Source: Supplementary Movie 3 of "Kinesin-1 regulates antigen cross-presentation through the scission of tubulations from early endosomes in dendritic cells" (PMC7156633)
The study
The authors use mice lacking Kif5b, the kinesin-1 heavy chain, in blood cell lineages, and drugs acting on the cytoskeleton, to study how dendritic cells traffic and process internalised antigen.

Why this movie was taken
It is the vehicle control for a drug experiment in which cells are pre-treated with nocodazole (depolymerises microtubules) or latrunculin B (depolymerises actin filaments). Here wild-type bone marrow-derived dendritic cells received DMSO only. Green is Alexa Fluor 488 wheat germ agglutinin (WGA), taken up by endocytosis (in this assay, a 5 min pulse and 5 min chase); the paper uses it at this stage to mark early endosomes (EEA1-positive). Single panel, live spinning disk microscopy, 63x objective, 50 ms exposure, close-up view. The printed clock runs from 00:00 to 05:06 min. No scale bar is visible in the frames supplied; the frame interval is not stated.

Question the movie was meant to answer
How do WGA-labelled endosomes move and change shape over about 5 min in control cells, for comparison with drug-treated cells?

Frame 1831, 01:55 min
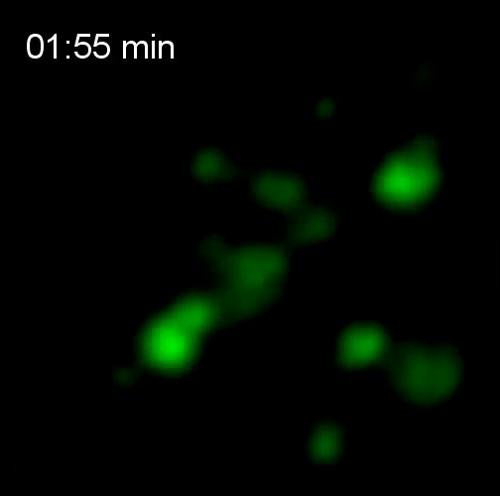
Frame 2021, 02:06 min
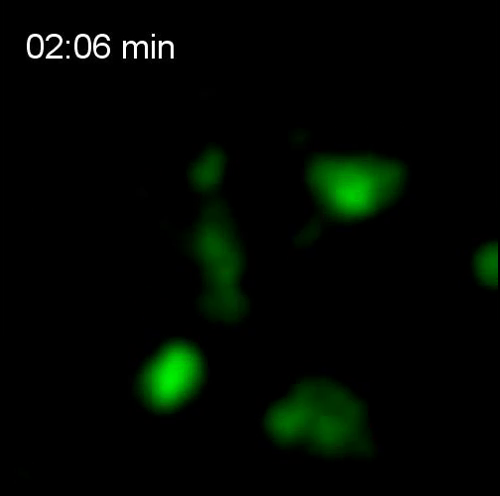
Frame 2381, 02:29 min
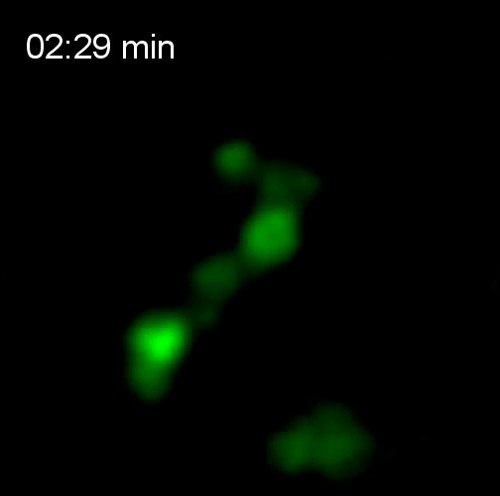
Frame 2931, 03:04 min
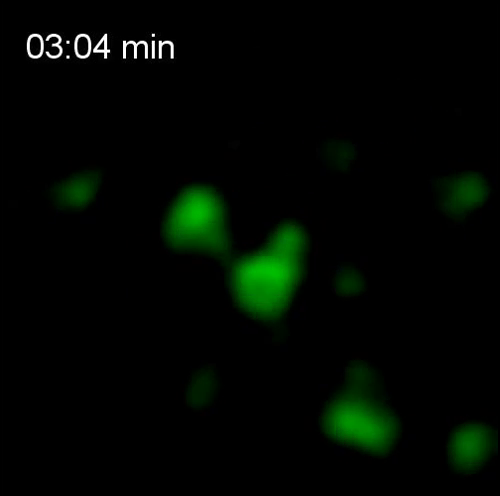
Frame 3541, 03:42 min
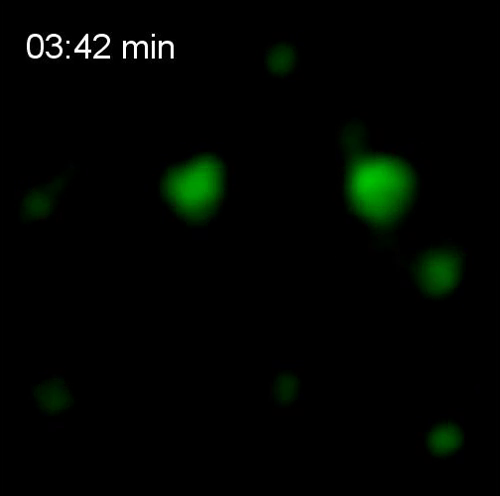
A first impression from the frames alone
A lightly loaded, highly deformable class of compartment repeatedly bridges the heavily loaded endosomes without filling up. Seen: the same role recurs in different places. A dim lobe is held between the rod and the flank endosome (01:49-02:06), a dim intermediate joins the large and flank endosomes (02:26-02:47), a dim body bridges two bright lower endosomes (02:55), and a dim bulb changes holder between the large and flank endosomes (03:55-04:20). In each case the connector is dimmer and more tubular than its partners and does not brighten to match them. The notes treat these as separate dockings. Inference: they may be one compartment type, such as a recycling or tubular sorting endosome, acting as a shuttle or physical linker, not simply early endosomes with less lectin. Defocus could make some bodies look dim and broad, and their identity is not continuous across the movie.

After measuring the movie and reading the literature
Dim endosome tubules briefly touch brighter endosomes
In one movie of one cell region, faint tube-like bodies touched two brighter endosomes at once in a few episodes without visibly filling up, but over the whole movie they touched bright bodies no more often than chance, and nothing shows that they are a separate kind of compartment.

Early endosomes have a round part that keeps cargo for degradation and thin tubules that carry recycling cargo away. The first reader proposed that faint, deformable bodies are a separate compartment that preferentially links bright endosomes without filling. The deciding tests, a recycling marker, fast 3D and photobleaching, cannot be run on a one-colour, one-plane movie.

The preference failed its broadest test. Over the whole movie dim-bright contacts number 234 against 238 with shuffled labels, and bright-bright 55 against 55. A narrower window with another threshold gave an excess, 318 against 281, and dim bodies of equal area had more partners, so the result depends on the analysis.

The episodes are real. All four named ones contain dim material touching brighter bodies, and a fifth appears at 01:24-01:47. A dim body lies between two clearly brighter ones in 26 of 271 sampled frames, in nine runs, four of them single frames.

They did not visibly fill in the three of five episodes that I could measure. The 02:26-02:45 connector fell from 68 to 52 while the rod stayed at 199-251, and a synthetic fill on that track was detected. The 02:44-02:57 body fell from 64 to 36, and dim material on the large endosome stayed at 0.11-0.25 of its peak for 66 s; these two had no own control. Against this, the first connector rose from 34-50 when free to 77-82 at docking, from blur or brief transfer.

Origins are mixed. One connector of five was first seen on a bright endosome, one was a free body before docking, and three were not seen to arise. Dimness itself says little: by my estimate, with assumed sizes, a thin tubule of equal lectin per membrane area would show about 0.3 of a membrane's brightness.

Other movies do not settle it: the untreated wild type shows contacts on a hazy background, latrunculin isolated frames only, and the zeros in Kif5b-null and nocodazole come from fields with few dim bodies.

The source paper describes tubulation, fission and fusion, prints this movie in Fig. 7c, and does not describe bridging or filling. The nearest opened paper shows recycling structures touching early endosomes without fusing, with markers; tubules leaving the vacuolar part are also known.

Ordinary sorting-endosome tubules and carriers are the best guess (about 60%); a distinct docking compartment remains possible (about 25%), and overlap in depth accounts for the rest. Cause and identity are untested.

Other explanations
A. A distinct recycling or tubular compartment that docks without mixing (the first reader's idea): about 25%. For: no filling in 3 of 3 episodes measured; one connector free before docking; such behaviour is reported for MON2/RAB4B structures. Against: contact does not follow brightness in the whole-movie test; one connector was first seen on a bright endosome; transient rise to 77-82 at one docking. 
B. Defocus or overlap in depth as main cause: about 15%. For: one plane; 4 of 9 bridging runs are single sampled frames. Against, weakly: the dimmest bodies have the narrowest edges (7.9 px against 15.5 px), but edge width also scales with size, and 79-90% of pixels are clipped to black. 
C. Halo of two bright neighbours: unlikely, as connectors have their own maxima and move separately. 
D. Chance contacts in a crowded field: agrees with the shuffle test for frequency, and can coexist with any of the above.

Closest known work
Nearest: PMC10511057 (MON2, 2020; opened): MON2/RAB4B recycling structures approach, touch and separate from SNX3 early endosomes without fusing, in HEK293 with markers. What is left as new here: one dim body touching two bright WGA endosomes, in a dendritic cell, without marker. 
PMC3091875 (Mesaki 2011; opened): transferrin tubules pinch off the EGF-holding vacuolar part; same tubule/vacuole division; no bridging in the passages read. 
PMC9359993 (FERARI 2022; opened): kiss-and-run of Rab5, Rab10, Rab11 vesicles on tubular SNX1 endosomes, with timed contacts; no dim connector between two vacuoles in the passages read. 
PMC7156633 (source; opened): tubulation, fission and fusion of these endosomes; no bridging. 
PMC8219167 (SNX-3; not opened, abstract only): interconnected recycling tubules in worm.

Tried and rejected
Contact against load: excess in one setting, none in the whole-movie run. First five-movie run gave no output and was replaced. Component tracking of a dim lobe jumped bodies; a peak tracker failed on it in one run (7 of 111 frames) and hopped in another, so its history was dropped. Edge sharpness as a focus test is weak. A natural positive control for filling was sought in untreated WT at 02:03-02:23, where two bright bodies join then separate: not usable; replaced by a synthetic ramp that worked for one episode.

